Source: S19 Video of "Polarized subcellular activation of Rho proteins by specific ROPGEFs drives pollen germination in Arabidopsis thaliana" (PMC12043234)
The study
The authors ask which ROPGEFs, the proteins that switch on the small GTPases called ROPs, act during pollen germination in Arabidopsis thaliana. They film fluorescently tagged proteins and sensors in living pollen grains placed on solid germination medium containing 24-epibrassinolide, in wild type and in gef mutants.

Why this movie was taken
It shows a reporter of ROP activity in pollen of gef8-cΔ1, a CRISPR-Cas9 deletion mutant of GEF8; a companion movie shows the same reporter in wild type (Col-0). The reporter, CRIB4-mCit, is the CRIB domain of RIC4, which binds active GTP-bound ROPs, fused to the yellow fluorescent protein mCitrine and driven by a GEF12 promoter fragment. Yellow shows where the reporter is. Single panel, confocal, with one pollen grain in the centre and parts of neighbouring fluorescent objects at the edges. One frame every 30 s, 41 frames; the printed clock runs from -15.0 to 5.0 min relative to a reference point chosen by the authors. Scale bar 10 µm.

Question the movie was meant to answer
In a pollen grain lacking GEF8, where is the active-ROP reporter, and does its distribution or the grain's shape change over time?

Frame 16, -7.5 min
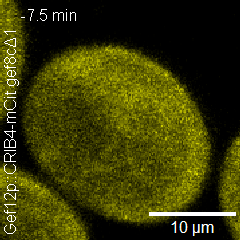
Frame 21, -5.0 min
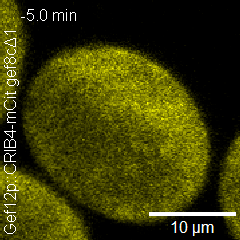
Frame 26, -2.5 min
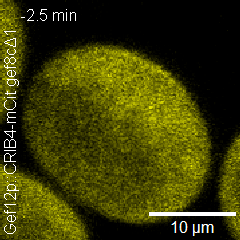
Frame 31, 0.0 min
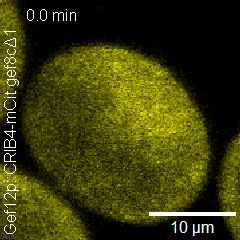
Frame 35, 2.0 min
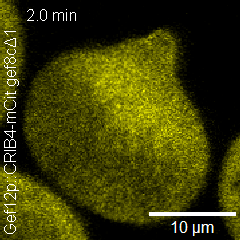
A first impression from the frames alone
Without GEF8, a transient CRIB4-mCit membrane layer marks the future tube site and fades minutes before breakout. Frames: a thin edge signal forms by about -7.5 min, is clearest at -7.0 to -6.0 min, is weak through about -2.5 min and is not separable from cytosol at 0.0 min. The tube emerges at the same place between 1.0 and 2.0 min, with no strong cap on it. Knowledge: the CRIB domain binds GTP-loaded ROP. Inference: another ROPGEF can activate ROP here, and an early pulse may specify the site and start wall softening or secretion, so that a strong domain is not needed at breakout. Alternatively, loss of GEF8 lets the domain start but not hold. The delay between peak and outgrowth is the unusual part.

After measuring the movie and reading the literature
Brief active-ROP patch precedes pollen tube without GEF8
In one filmed pollen grain lacking the ROP activator GEF8, a reporter of active ROP gathers at the cell edge where the tube will emerge about 7 minutes later and then mostly fades before breakout, and the source paper already shows this grain.

When an Arabidopsis pollen grain germinates it must choose one spot on its surface and switch on ROP proteins there. This movie shows a reporter of active ROP in one grain lacking GEF8, a ROP activator. The first reader saw a thin bright layer at the future tube site that faded minutes before the tube appeared.

In this one grain, the layer is real. Relative to the cytosol beneath, the edge signal at the site is 0.82 early, peaks at 1.36 at -6.5 min and is about 0.95 near 0.0 min. The peak is 13 null standard deviations above other stretches of the edge; an excess of 2.5 remains at 0.0 min, so it has mostly, not wholly, faded. A second, weaker patch beside it does not fade before breakout. Part of the fall is a brighter cytosol. The edge sharpens slightly on other sides too, so some focus or shape change is possible, but there it raises no layer.

Three of five other movies show a layer above their own background: wild-type CRIB4, GEF9 and GEF8. GEF11 fails the metric, though a layer is visible by eye; GEF12 shows none. GEF9 peaks at -6.0 min and is lost before outgrowth; the wild-type reporter is stronger and holds. The likely reading is that remaining activators, perhaps GEF9, still switch ROP on weakly. That cause is inferred: no GEF was imaged in the mutant.

The source paper already has this. Fig 4C prints this grain at -06:30 with an arrowhead and at 00:00 without an evident layer, and Fig 4D its kymographs. The reporter accumulates in 83% of 12 gef8 grains, more weakly. The delay is ordinary: the wild-type reporter peaks on average 8.5 min before germination, and GEF8, GEF9 and GEF11 patches are lost for minutes and return at outgrowth, which the authors call biphasic. Earlier work saw vesicles gather 3-20 min ahead at the site and suggested wall softening (PMC4404733); nothing here tests that.

What is left is whether GEF8 helps hold the patch. The evidence is one mutant movie against one wild-type movie. It is weakened by the paper's own counts: only 4 of 12 wild-type grains kept the patch continuously, and the 12 mutant traces show no common early decay. Per-grain durations in the paper's data, then z-stacks with a non-binding CRIB, would settle it; neither could be done here.

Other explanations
1) GEF8 loss lets the domain start but not hold: about 15%. For: this grain fades to 0.95-0.97 while the wild-type movie holds 1.41. Against: one grain each; 8 of 12 wild-type grains did not persist continuously (from 4 of 12); S7A gef8 traces peak at many times, some after 0. Needed test, per-grain duration in S1 Data, could not be run: the file is not available here.
2) An early pulse licenses the site and starts wall softening or secretion: about 30%, untested. For: vesicles gather under the site 3-20 min before germination (PMC4404733). Against: the movie reports neither.
3) The patch moves out of the focal plane: about 25% as a contributor. For: no z-stack; edge sharpness changes on several sides; patches shift laterally in the paper; the second patch near 90° outlasts the first. Against: outline stays within about 1 px.
4) Brighter cytosol hides the layer: a partial contributor (cytosol up about 15%, edge down about 20%).
5) Pure focus, edge or noise artefact: under 5%.
6) Unspecific membrane gain: about 10%. The GEF12 movie shows no matching layer, but is a weak control.

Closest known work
Nearest: PMC12043234 (source, opened): same reporter, mutant, grain and site. Left over as new: only a per-frame trace of this grain's fade, and the unstated duration in gef8. PMC4404733 (opened at passages): ARO1-GFP vesicles transiently gather under the future site about 3-20 min before germination and may soften the wall; same place and timing, different marker, no gef mutant. PMC5536948 (abstract only): two modes of Cdc42 activation in yeast polarization; analogy. PMC6030205 (abstract only): REN4 and endocytosis remove active ROP1 in growing tubes; a different stage.

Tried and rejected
Edge measures in checks sampled the blurred rim and missed the layer; replaced once depth profiles put it 4-8 px inside. A check used a wrong depth scale and is discarded; a check replaces it. A neighbouring-grain edge control for focus failed (no valid values). Neighbour intensity falls from 96-109 to 82 near -6 min and recovers to 107, so some general intensity drift exists; the layer is a ratio within the grain and the off-site sectors do not follow it. My earlier statement that no edge sharpening occurred elsewhere was too strong and is corrected. GEF11 and GEF12 metrics are contaminated by neighbours. A general claim of mutant-specific early fading was rejected.

